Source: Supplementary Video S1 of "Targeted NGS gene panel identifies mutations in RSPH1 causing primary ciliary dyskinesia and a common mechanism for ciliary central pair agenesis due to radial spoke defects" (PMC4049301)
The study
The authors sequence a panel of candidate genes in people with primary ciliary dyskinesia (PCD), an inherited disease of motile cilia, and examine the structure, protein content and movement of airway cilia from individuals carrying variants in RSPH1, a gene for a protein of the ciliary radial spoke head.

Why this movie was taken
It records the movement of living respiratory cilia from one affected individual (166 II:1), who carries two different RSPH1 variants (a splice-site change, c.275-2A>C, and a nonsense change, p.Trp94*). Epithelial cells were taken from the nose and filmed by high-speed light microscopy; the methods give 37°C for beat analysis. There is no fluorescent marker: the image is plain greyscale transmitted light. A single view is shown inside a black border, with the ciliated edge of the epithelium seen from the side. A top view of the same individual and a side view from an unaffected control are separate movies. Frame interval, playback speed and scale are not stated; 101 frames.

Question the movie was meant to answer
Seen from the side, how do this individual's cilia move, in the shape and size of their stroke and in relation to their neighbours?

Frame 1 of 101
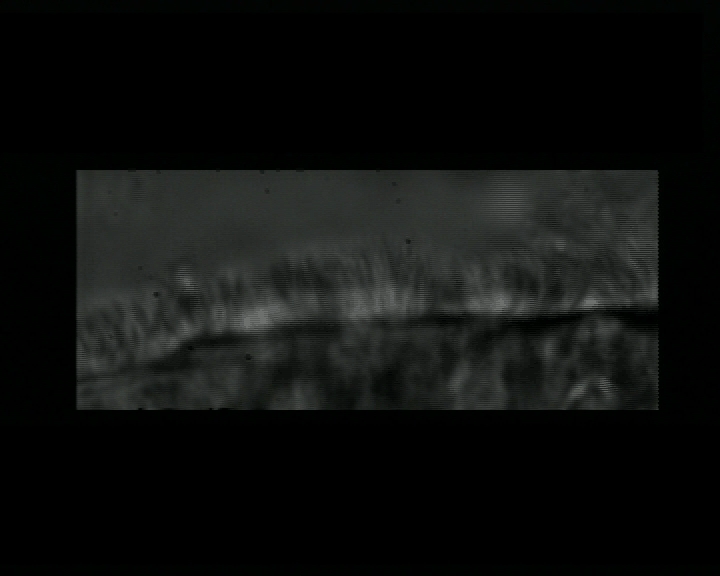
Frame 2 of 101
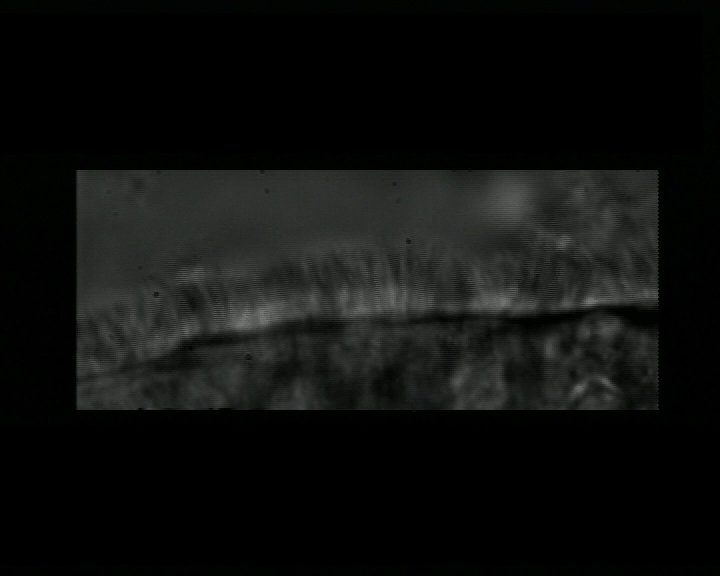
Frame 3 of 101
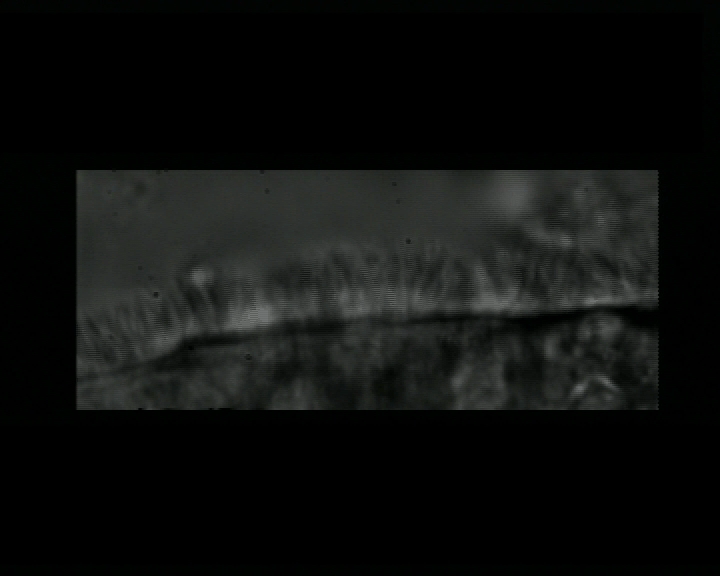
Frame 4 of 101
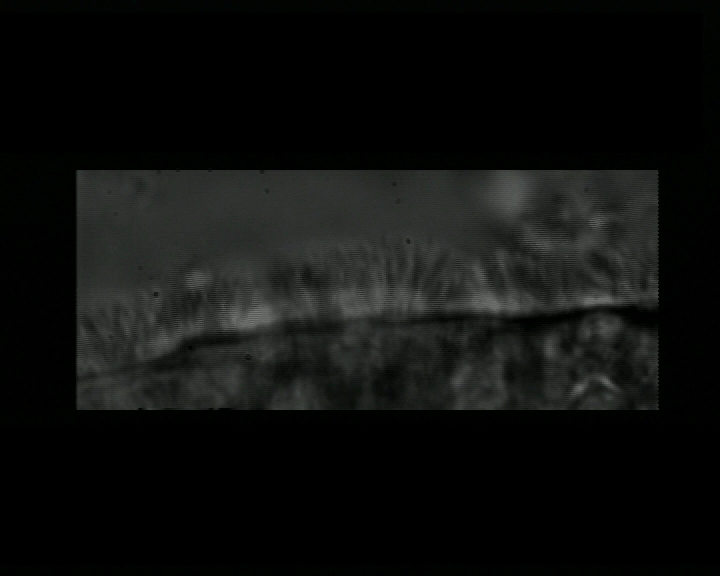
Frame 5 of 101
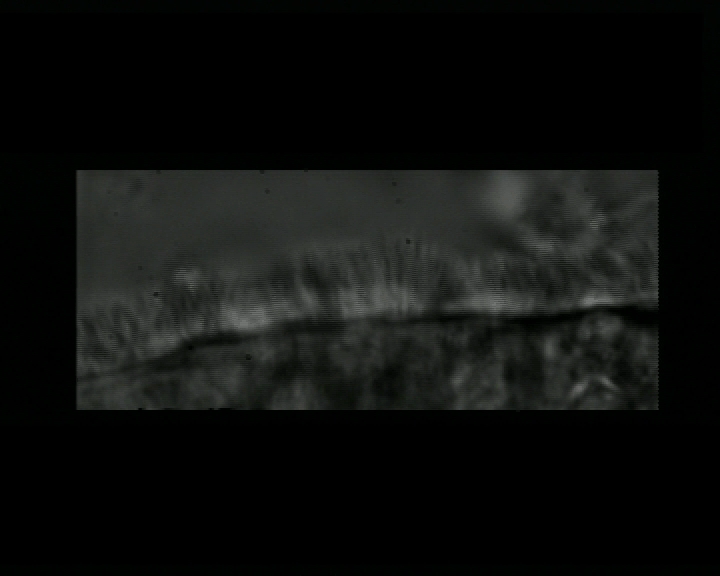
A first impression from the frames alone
One epithelial strip keeps three different apparent rhythms, with synchrony only in the centre. My notes record repeats of about three frames beyond the step, about four through the centre and about five at the opposite end, against a still apical border. The central groups turn at nearly the same moment despite their separation, with no obvious travelling phase lag. In healthy airway tissue, neighbours usually differ slightly in phase but share a similar rate. Domains of locked cilia bordered by unlocked ones could mean that hydrodynamic coupling works locally but fails where residual spoke-head function, load or cilium orientation changes. With only three to five samples per cycle, the true rates, and even their order, could be aliased. Aliasing of a single shared rate would not by itself give different repeats at one camera speed, so the difference is firmer than the values.

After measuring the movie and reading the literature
One airway strip holds several beat rhythms
Along one strip of airway cells from one person with an RSPH1 defect, different places repeat at different rates, and four groups of cilia in the middle share almost the same rate without beating at the same moment.

Three needed tests could not be made or failed. No control strip is long enough, the true rates are under-sampled, and the check for coupling mostly came out against it.

Airway cilia normally sweep with neighbours slightly out of phase. The first reader saw three rhythms in one strip from a person with RSPH1 variants, with the centre in synchrony.

The recording has a defect: its interlaced fields are paired one frame out. Re-pairing sharpens the image but adds no time samples, so two to five samples per beat remain and even the order of rates is unknown.

Within that limit, different apparent rhythms are present in this one strip. Brightness peaks exceed frame-shuffled controls in 11 of 11 sectors: 2.9 frames in both left sectors, about 4.15 frames in seven of eight central sectors, and 5.3 frames in the single right sector. Motion flow is less tidy: the central rate leads in only 15 of 29 central windows, the left rate in three of six, and the right rate in none of three. The right-end rhythm is therefore weak. Further rates near 0.37 and 0.18 cycles per frame intrude, so 'three' is too few. One rate at one camera speed cannot give these unrelated peaks, and specimen shake is far too small.

Simultaneous turning is not supported. Four of six central groups agree within about 1% in rate, but the group under the bright body is offset by 0.17 cycle from the bundle and 0.41 cycle from the right-centre group. The other two groups slip in phase. A fitted lag raises coherence from 0.68 to 0.88, but it has no null, its slope changes along the strip, and the phases are not monotonic. All 15 pairs beat a noise null, yet only one pair, neighbouring groups, shares phase fluctuations clearly, three are negative, and the body-bundle offset drifts. Near-equal rates without coupling remain likely. Mucus moves at the same rate but may be passive.

The same person's top view also has blocks at different rates, without a shuffle test and with some possibly passive blocks. It is the only one of four other movies with any support.

The paper reports a normal mean rate and 'uncoordinated' cilia; the passages read give no within-strip map, Figure 3 shows structure only, and the supplement only lists titles. The nearest known work maps patchwork rates in mucociliary recordings, including RSPH4a disease; zebrafish show the same. What is left is one RSPH1 example. An ordinary patchwork is the likely answer. No part of the movie tests whether spoke-head loss, load or orientation sets its borders.

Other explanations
1. Aliasing of one shared rate: about 3%. At uniform sampling one rate gives one apparent rate; 0.343 and 0.189 are not folded harmonics of 0.241 (0.48, 0.28, 0.04). Uniformity is supported by phase residuals of 0.03-0.04 cycle in body and bundle.
2. Field mis-pairing: a real defect, about 2% as the cause. Peaks agree in 56 of 57 columns of either field, though the two fields share exposures and so are not independent.
3. Camera or specimen shake: about 2%; 0.02-0.03 px at 0.24.
4. Mucus contributes to the shared central rate: about 25%. The mucus region peaks at 0.24 and the signal is strongest beneath it; against, the bright body far from it has 0.240. Mucus may be passive.
5. Near-equal rates without coupling: about 60%. For: drift and mostly absent shared phase fluctuations. Against: high locking values, with only 24 cycles to judge.
6. Borders set by RSPH1 loss, load or orientation: about 8%; untested.
Items 4 to 6 concern cause and can coexist with the patchwork.

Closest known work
Nearest: PMC13672628 (opened): maps of mucociliary activity with patchwork frequency and coordination, only weakly related to each other, with healthy, HYDIN, RSPH4a and DNAH11 recordings. Same: patchwork of rates in airway cilia, including a spoke-head gene. Left as new: only that one RSPH1 side-view strip shows several apparent rates.
PMC9940908 (opened): zebrafish nose and brain frequency patches, synchrony limited to about 20-30 micrometres, local waves; cites human airway data as agreeing. Differs: healthy zebrafish.
PMC6467870 (opened): coordination lost with distance in human airway cultures.
PMC5799192 (opened): human bronchial cultures, 18.3 +/- 3.2 Hz and a frequency map.
PMC10394421 and PMC3607980, opened: methods that map or histogram frequency in a field.
PMC7147805 (opened): Rsph4a mouse; circular motion, no within-strip rates in the passages read.

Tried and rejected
Doubling time resolution from fields: not possible. One aliased rate: rejected. Shake: rejected. Simultaneous central turning: rejected. One steady travelling wave: not shown; the slope differs between 0.0009 and 0.0021 cycle/px and phase is not monotonic. Right-end rhythm by flow: failed, 0 of 3 windows. Coupling by shared phase fluctuation: failed in 14 of 15 pairs. Control comparison: S5 holds fewer than two cycles, so its apparent 0.05/0.10 mixture is a filter and harmonic effect. Not done: matching to cell borders, shuffle tests on S2 or half-movies, a null of independent equal-rate oscillators.

